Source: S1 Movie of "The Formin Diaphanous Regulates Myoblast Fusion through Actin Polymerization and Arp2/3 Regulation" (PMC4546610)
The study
The authors ask whether the formin Diaphanous (Dia), which nucleates and elongates linear actin filaments, has a role in the fusion of myoblasts into multinucleated muscle in Drosophila embryos. Fusion-competent myoblasts attach to a founder cell or myotube; in wild type, a transient F-actin focus marks the fusion site.

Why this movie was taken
To watch live myoblasts expressing DiaDN::GFP, a truncated Dia designed as a dominant negative. Stage 15 embryo with three copies of UAS-diaDN::GFP and UAS-moesin::mCherry, driven by two copies of the mesoderm/muscle driver DMef2-Gal4. Green: DiaDN::GFP, labels myoblasts and myotubes. Red: Moesin::mCherry, reports F-actin. The arrow marks an attachment site between myoblasts and a myotube; the arrowhead marks a detached myoblast. Single panel, confocal, probably maximum projections of 0.5 µm sections; one image every 30 or 60 s (which is not stated for this movie). No clock or scale bar is visible. The last frame looks very different from the first (other field, almost no red, no arrows); the paper does not explain this, and it may be a separate clip.

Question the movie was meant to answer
How do F-actin and the attached myoblasts behave over time when DiaDN is expressed?

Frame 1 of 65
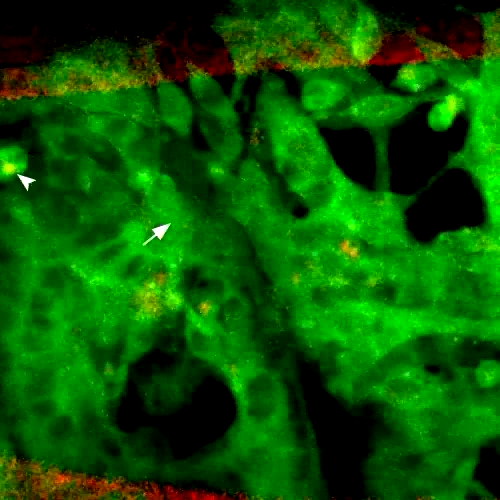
The muscles of this Drosophila embryo are being assembled by cell fusion. From other work, founder cells and fusion-competent myoblasts recognise each other through adhesion receptors of the immunoglobulin family. The fusion-competent cell then builds a dense F-actin focus, largely through Arp2/3, that pushes into its partner until a pore opens; in wild type the focus precedes fusion by about 12 minutes on average, sometimes more than 30 (PMC4256407). Diaphanous lies within that focus and along its filopodia (PMC4256407), so it could supply linear filaments. DiaDN, expressed throughout the mesoderm, tests whether that contribution is needed.

By stage 15 most fusion is normally finished, yet rounded and elongated single myoblasts still lie beside larger DiaDN::GFP-filled masses, which are probably myotubes. This suggests that fusion is impaired, though one frame cannot separate a block from a delay. At the marked attachment site, myoblasts abut the myotube without an obvious Moesin::mCherry focus, so adhesion may have occurred without strong actin accumulation. However, nearly nine-tenths of the tissue shows no Moesin signal at all, not even a cortex, so only strong accumulations would be visible here. A few patches do stand out, and the detached myoblast holds a compact spot rich in both markers. These could be residual foci, collapsed cortex or debris from dying cells. The test is whether attached cells gain foci, fuse or let go.

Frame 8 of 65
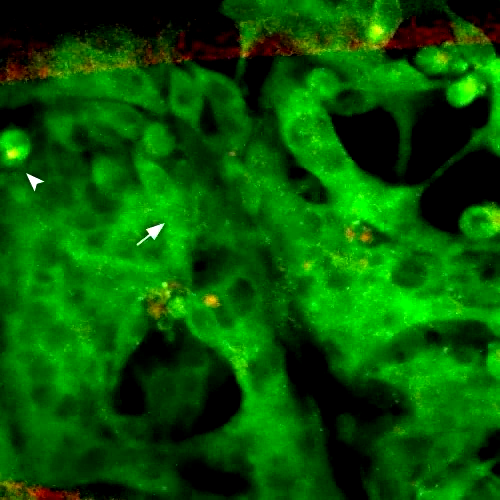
The myoblasts at the marked site stay attached to the myotube but do not merge with it. Their outlines remain, a rounded cell just beyond them becomes more distinct, and no Moesin::mCherry focus builds at the contact. Adhesion is therefore holding without visible fusion, although seven frames, perhaps 3 to 7 minutes, is still shorter than many wild-type foci last.

Other contacts are loosening. A slender process that joined a spindle-shaped myoblast to the large mass thins and then ends in a blunt tip just short of it, so it has probably let go and begun to retract, unless its end left the imaged depth. Nearby, another cell at the edge of the tissue rounds up.

The detached myoblast stays round and keeps its spot, so Moesin-rich accumulation there is not tied to a fusion site. The tissue patches also persist, and one breaks up beside a dark space, which favours debris, perhaps inside an unlabelled macrophage, over fusion foci.

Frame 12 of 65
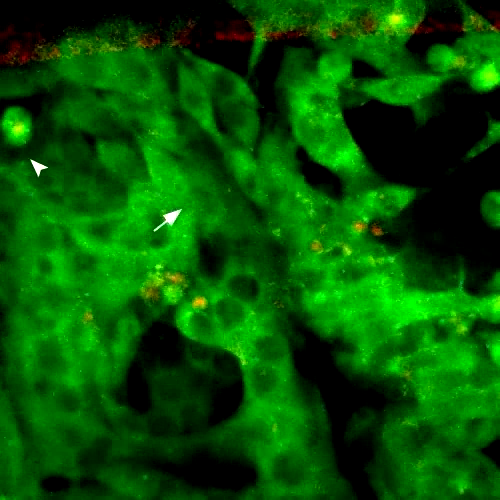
The marked myoblast stays against the myotube and builds no F-actin focus, while long-range contacts between other cells disappear from view. The process that ended just short of the large mass dims along its outer half at frame 10, with its faint tip still in place, and only the basal stub remains by frames 11 to 12. Retraction under cortical tension could do this once adhesion fails, but fading in place is better explained by the process tilting out of the imaged depth. A second process, still bridging to the mass at frame 8, thins and has a gap by frame 12. The adjoining flank of the mass fades over the same frames, which again favours a depth change, so detachment is not established for either process.

At the marked site the elongated myoblast stays against the myotube. The rounded cell beyond it loses its outline, but with the depth changing and no Moesin::mCherry build-up, that is weak evidence for fusion.

The detached myoblast keeps its spot. One persistent Moesin-rich patch now sits in a round, DiaDN::GFP-poor space, as debris engulfed by a macrophage would.

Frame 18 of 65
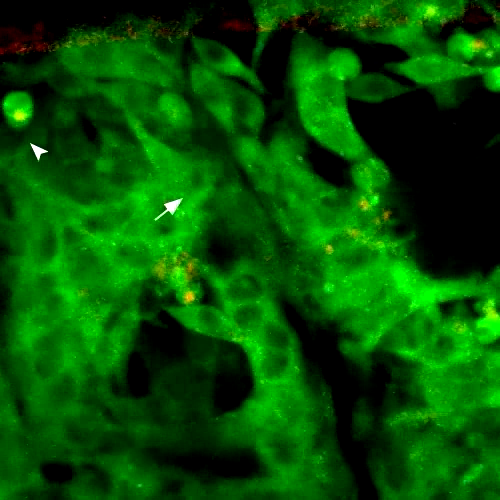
The marked myoblast remains a separate cell that adheres to the myotube without fusing. Its tapered body becomes clearer, and no Moesin::mCherry focus forms at the contact. The rounded cell beyond it is distinct again by frame 13, so its loss of outline was a depth effect, not fusion.

Other unfused cells keep remodelling, so DiaDN has not frozen their cytoskeleton. A pointed cell at the tissue edge loses its tip by about frame 14 and rounds up against the neighbouring elongated cell, while a fine protrusion on the large mass shortens until it is gone. Cortical actomyosin tension probably drives both. A blunt cell bordering the large cavity draws out into a spindle, and a Moesin patch beside its tip, where it meets the adjacent tissue column, peaks at frame 16 and mostly fades by frame 18. The spindle stays intact, so this is transient actin assembly without visible fusion.

In the large mass, a Moesin- and DiaDN-rich streak builds from about frame 15 and is still present at frame 18. It follows a cell border rather than forming a compact focus, so it is probably a strip of cortical actin. The detached myoblast stays round, keeping its spot off-centre.

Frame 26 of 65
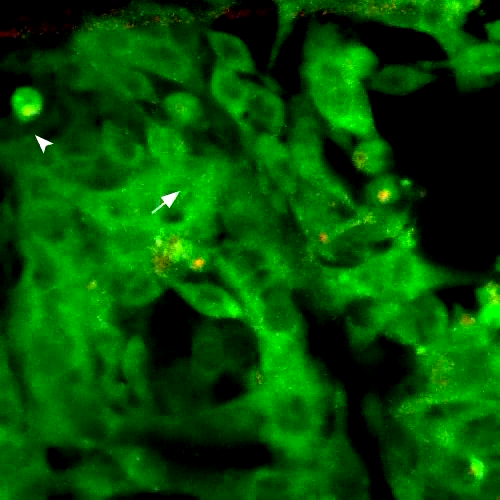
Most myoblasts keep adhering and changing shape, but one round cell loses its border with a larger neighbour and is the best candidate so far for fusion. This cell sits on the large elongated cell with a sharp outline until frame 21, when a DiaDN::GFP-rich punctum with weak Moesin::mCherry lies at their contact. The intensity step across the contact then collapses between frames 21 and 24, leaving a continuous DiaDN-rich bridge. That is what cytoplasmic merging would look like; one cell sliding over the other could look similar, so fusion is possible but unproven.

At the marked site, the tapered myoblast blurs around frames 22 to 25 and a blunter cell stands in its place by frame 26, presumably the same one tilted or contracted. It is distinct from the myotube and has no Moesin focus.

The spindle cell bordering the cavity again forms a Moesin punctum at the tip touching its neighbour, bright at frames 23 and 24 and gone by frame 26, while DiaDN stays enriched there. Moesin had accumulated beside this contact some eight frames earlier, so the junction assembles actin repeatedly but unproductively.

Below the elongated cell, one cell rounds up by about frame 22 and a second round body with a compact Moesin spot separates by frame 25. The Moesin-rich streak borders a widening, DiaDN-poor lens and weakens by frame 25.

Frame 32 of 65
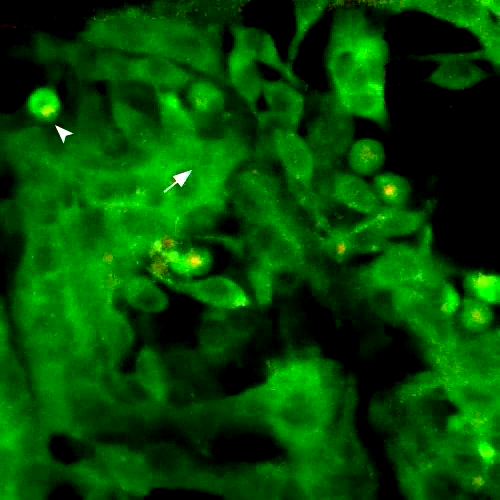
The marked myoblast still adheres without fusing, and several other cells become more clearly separate. At the marked site, the blunt myoblast appears tapered from about frame 30; no Moesin::mCherry focus forms at its contact, and the rounded neighbour stays distinct. Deeper in the tissue, an oval cell with its own nucleus resolves between the larger masses.

The round cell that lost its border with the elongated cell does not become separate again. It flattens into a corner of that cell, whose interior shows more than one nucleus, so fusion remains possible, though an overlapping cell is not excluded.

The spindle cell beside the cavity concentrates Moesin in its DiaDN-rich tip once more, at frames 27 to 30. The signal is broader and weaker than before, and the cell stays whole as its neighbour leaves view. The contact therefore does not lead to visible merging.

The round cell below the elongated cell loses its remaining contact by about frame 28 and becomes nearly spherical across a widening gap, probably rounded by cortical tension. Its Moesin is a broad patch, while its neighbour keeps a compact spot. Near the cavity, another long-lived spot sits inside a round DiaDN-rich body with a dark margin, which favours a detached or dying cell.

The tissue column beside the cavity dims, nuclei included, and is gone by frame 31; loss of the imaged depth is likelier than retraction.

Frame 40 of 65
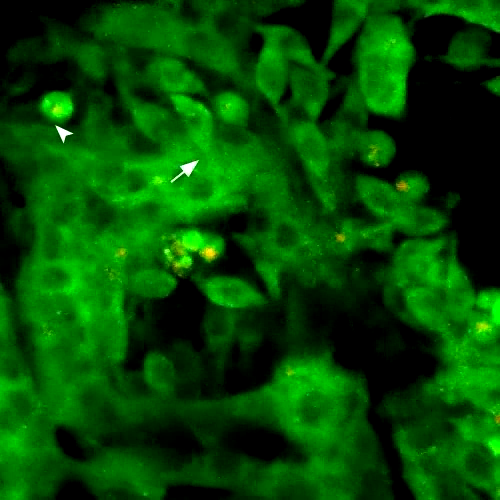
A transient Moesin::mCherry focus appears inside the myotube mass beside the marked site. It emerges around frames 32 to 33, is brightest at frame 38 and is weaker at frame 40, by then some 4 to 8 minutes old. It lies more than a cell diameter from the marked contact, among closely packed nuclei. Its compact form and rise resemble a fusion focus, so DiaDN has not abolished such assemblies everywhere; which cells it joins cannot be resolved.

The marked myoblast itself comes fully into view, with its own nucleus and a tail running to the myotube. No focus forms at its contact, and its rounded neighbour stays separate.

In the central tissue, the oval cell shows an increasingly clear long taper from about frame 36, aimed toward a persistent Moesin spot. The spot dims but remains, and the cell stays intact. The taper may be a growing process or one entering the imaged depth.

The sphere beside the gap changes its actin: its broad Moesin patch tightens by about frame 35 and lies near its edge by frame 40. Rounded cells thus concentrate F-actin without an evident fusion contact, probably through cortical collapse or early death.

Beside the cavity, the Moesin-spotted body resolves into several DiaDN::GFP-rich globules, strengthening the case for a fragmenting or engulfed cell. The adjacent spindle cell loses its DiaDN-rich tip without merging.

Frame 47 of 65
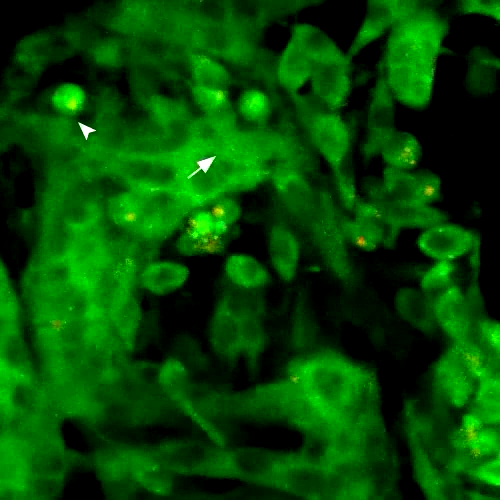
The Moesin::mCherry focus inside the myotube mass near the marked site persists to frame 42 and is gone by frame 43. Its total life of about 11 frames, or 5 to 11 minutes, is comparable with a wild-type fusion focus, which averages about 12 minutes before fusion (PMC4256407). Its loss could mark a fusion, a failed attempt or a slip out of depth; no cell is seen to merge there.

The marked myoblast appears to shorten by about frame 43, losing sight of its tail and looking like a small round body. A faint Moesin signal flickers at its far side around frames 41 and 47, away from the myotube contact, so no fusion focus is evident. The spindle cell beside the cavity also shortens into an oval by frame 45. Cortical contraction could explain both, but so could the shifting depth.

The central tapered cell nears the small cell that holds the long-lived Moesin spot. A second Moesin punctum appears in the gap between them at frame 46 alone, too brief to establish a focus, while the original spot persists.

Elsewhere, a club-shaped myoblast shows a thin process crossing toward the lower myotube, faint by frame 41 and robust by frame 44, without a Moesin focus at its tip. It may be growing or only coming into view. Across the gap, a compact mass resolves into individual cells, suggesting clustered, unfused myoblasts rather than one myotube.

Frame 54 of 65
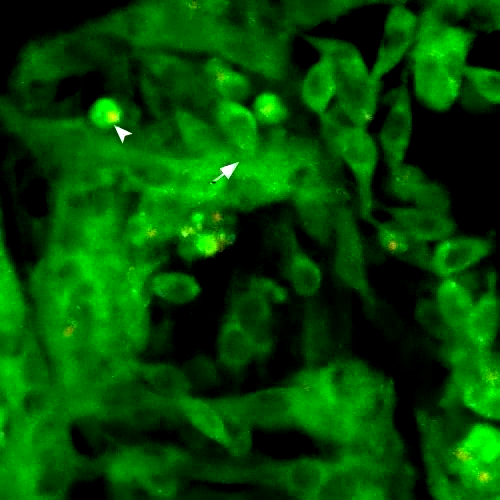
The marked myoblast is still attached and unfused: its tapered body, with its own nucleus, is clear again by frames 51 to 54 and points into the myotube without a Moesin::mCherry focus at the contact.

The central tapered cell offers another test. By frame 49 its process reaches the small Moesin-spotted cell, and by frame 54 a thin neck joins them. Both bodies remain separate, and the spot lies away from the neck. The cells probably adhere, and cortical tension may be drawing out the smaller one, without productive fusion.

The detached myoblast keeps its spot and moves about one cell diameter toward the marked site while the muscle mass hardly shifts, as a poorly anchored cell would. The sphere beside the marked cell moves more slowly the same way and gains a central Moesin patch from about frame 52, so rounded cells again accumulate F-actin reporter away from obvious fusion contacts.

Across the gap, two Moesin patches fade as a spindle cell emerges beside them; shifting depth probably contributes, so fading alone is not evidence of focus dissolution. The thick part of the club-shaped myoblast now lies along the line of its process, making a spindle between the myotubes. Its body may have slid along the process, or another level of the cell has come into view.

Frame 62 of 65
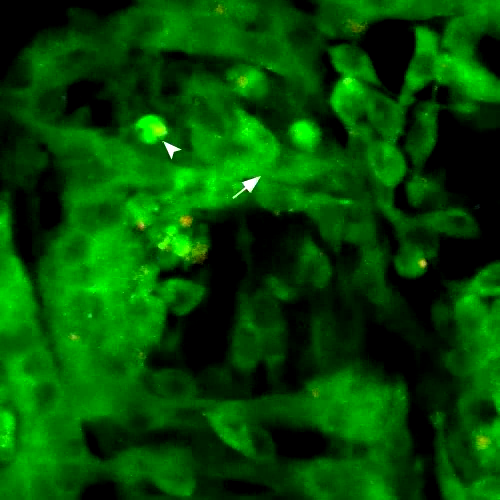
The marked myoblast stays adherent and probably unfused. It keeps a clear outline and tapers into the myotube through frame 59, then loses its sharp border and nucleus by frame 61. That could resemble cytoplasmic merging, but no Moesin::mCherry focus precedes it and nearby cells blur too, so a depth change is likelier.

The detached myoblast slides another one and a half cell diameters toward this site while the muscle mass hardly moves. The sphere beyond the marked cell travels about one diameter in the same direction, away from the site. Two unattached round cells moving together suggest passive transport, perhaps by fluid or by sliding of neighbouring tissue, rather than attraction to the myotube. The detached cell's Moesin spot bulges at its leading margin at frames 58 and 60, and a DiaDN::GFP-poor notch opens on its opposite side by frames 61 to 62, suggesting local cortical remodelling or early breakdown. The sphere keeps its Moesin patch through about frame 61 and shows it only weakly at frame 62.

The small cell joined to the central tapered cell rounds up with its Moesin spot opposite the neck, without merging. The fragmented DiaDN-rich cluster moves against the drift of the round cells, toward the large mass, perhaps carried by an unlabelled macrophage.

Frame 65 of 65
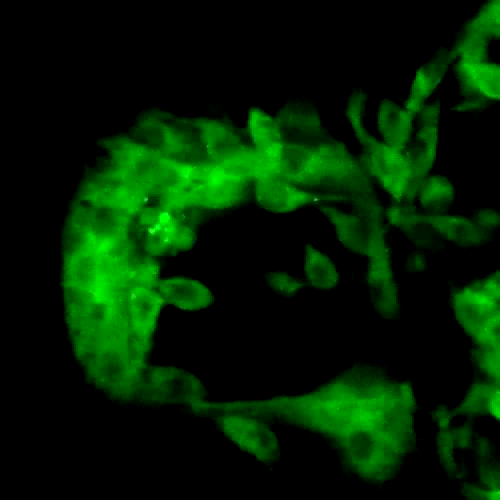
The marked myoblast remains attached without visible fusion through frame 64. Its curved border sharpens again and no Moesin::mCherry focus forms, so its blurring at frame 61 was probably a depth effect. The detached myoblast keeps both its Moesin spot and the notch opposite it through frame 64, so the change in its shape lasts at least four frames; remodelling or early breakdown remains possible. The sphere beyond the marked cell shows its Moesin patch again. The central small cell also stays separate, with its spot away from the neck. Beside the cavity, a protruding myoblast and the cell it touches resolve as two bodies with their own nuclei.

The abrupt loss of surrounding tissue, round cells and essentially all Moesin signal at frame 65 is too sudden to be biological. The remaining cells line up best with frame 64, so this is probably the same region in a different section or processed image. It cannot show actin loss, but it reveals many single myoblasts still attached to larger masses. Overall, most attached myoblasts stay unfused and the marked contact never gains a focus, as expected if DiaDN blocks fusion after attachment. Without a control, delay remains possible, as do rare fusions.

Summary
Fusion-competent myoblasts in the Drosophila embryo normally adhere to a founder cell or myotube, build a transient F-actin focus, then open a pore. Here, with DiaDN::GFP expressed, adhesion persists and no fusion can be proven over 64 frames, about 32 or 64 minutes depending on the interval. A myoblast abuts the myotube at the marked site from frame 1. It is tapered at frame 18, shows its own nucleus at frames 40 and 54, and is still distinct at frame 64; it cannot be followed continuously through frames 22–25. Its apparent shortening at frames 43–47 and blurring at frame 61 both reversed, so they were probably depth effects.

Other cells stay active: a cell rounds up and separates by frame 32, and a process makes a thin neck with a small cell by frame 54. Some processes vanish by frames 10–12, probably partly by leaving the imaged depth. One round cell loses its border with a larger cell at frames 21–24 and does not separate again by frame 32, the best candidate for a fusion. The detached myoblast keeps a Moesin spot and slides two to three cell diameters toward the marked site over frames 48–62, while another round cell moves the same way. Frame 65 is probably the same region in a different section or processed image, so it cannot show actin loss.

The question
The movie answers this partly. The marked myoblast stays adherent and separate, and no Moesin::mCherry focus forms at its contact (frames 1, 18, 32, 40, 54 and 64). Transient accumulations do occur elsewhere. One spindle cell's contact brightens around frames 16, 23–24 and 27–30 without merging, and a compact focus inside the myotube mass lasts from about frame 32 to 42. That is 5 to 11 minutes, against a wild-type average of about 12 (PMC4256407), and its outcome cannot be seen. Most lasting Moesin spots lie in rounded cells or debris. This fits DiaDN impairing fusion after attachment, with foci absent at the marked site but not everywhere. However, there is no control, focal depth shifts, and the Moesin signal is zero over about nine-tenths of the tissue, so weak foci and normal cortex would be missed. Contacts that fused before frame 1 are unseen. Delay, or effects of DiaDN beyond endogenous Dia, remain possible.

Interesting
1. Rounded cells keep compact Moesin spots; the detached myoblast's lasts throughout. This could be a focus retained after detachment, collapsed cortex or early death. I am confident of the persistence, but not of the cause. Imaging an adhesion receptor such as Sns with a caspase reporter would separate these.

2. The repeated flashes at the spindle cell's contact suggest that focus assembly can start but not be sustained, perhaps through Arp2/3 when Dia is blocked. Confidence is low to moderate, because local cortex and depth shifts could mimic them. Full z-stacks with a membrane marker and an Arp2/3 reporter, beside driver-only controls, would test it.

3. Several nuclei line the tissue column beside the cavity at frame 18, the elongated cell shows more than one by frames 9–13, and the large masses at frame 65 also contain more than one. Some fusion may have preceded effective DiaDN levels or still occurs rarely, as the round cell at frames 21–24 hints; or these may be tightly packed single cells. Confidence is low. Membrane and nuclear markers, with nuclei counted per myotube from stage 12 onward, would decide.

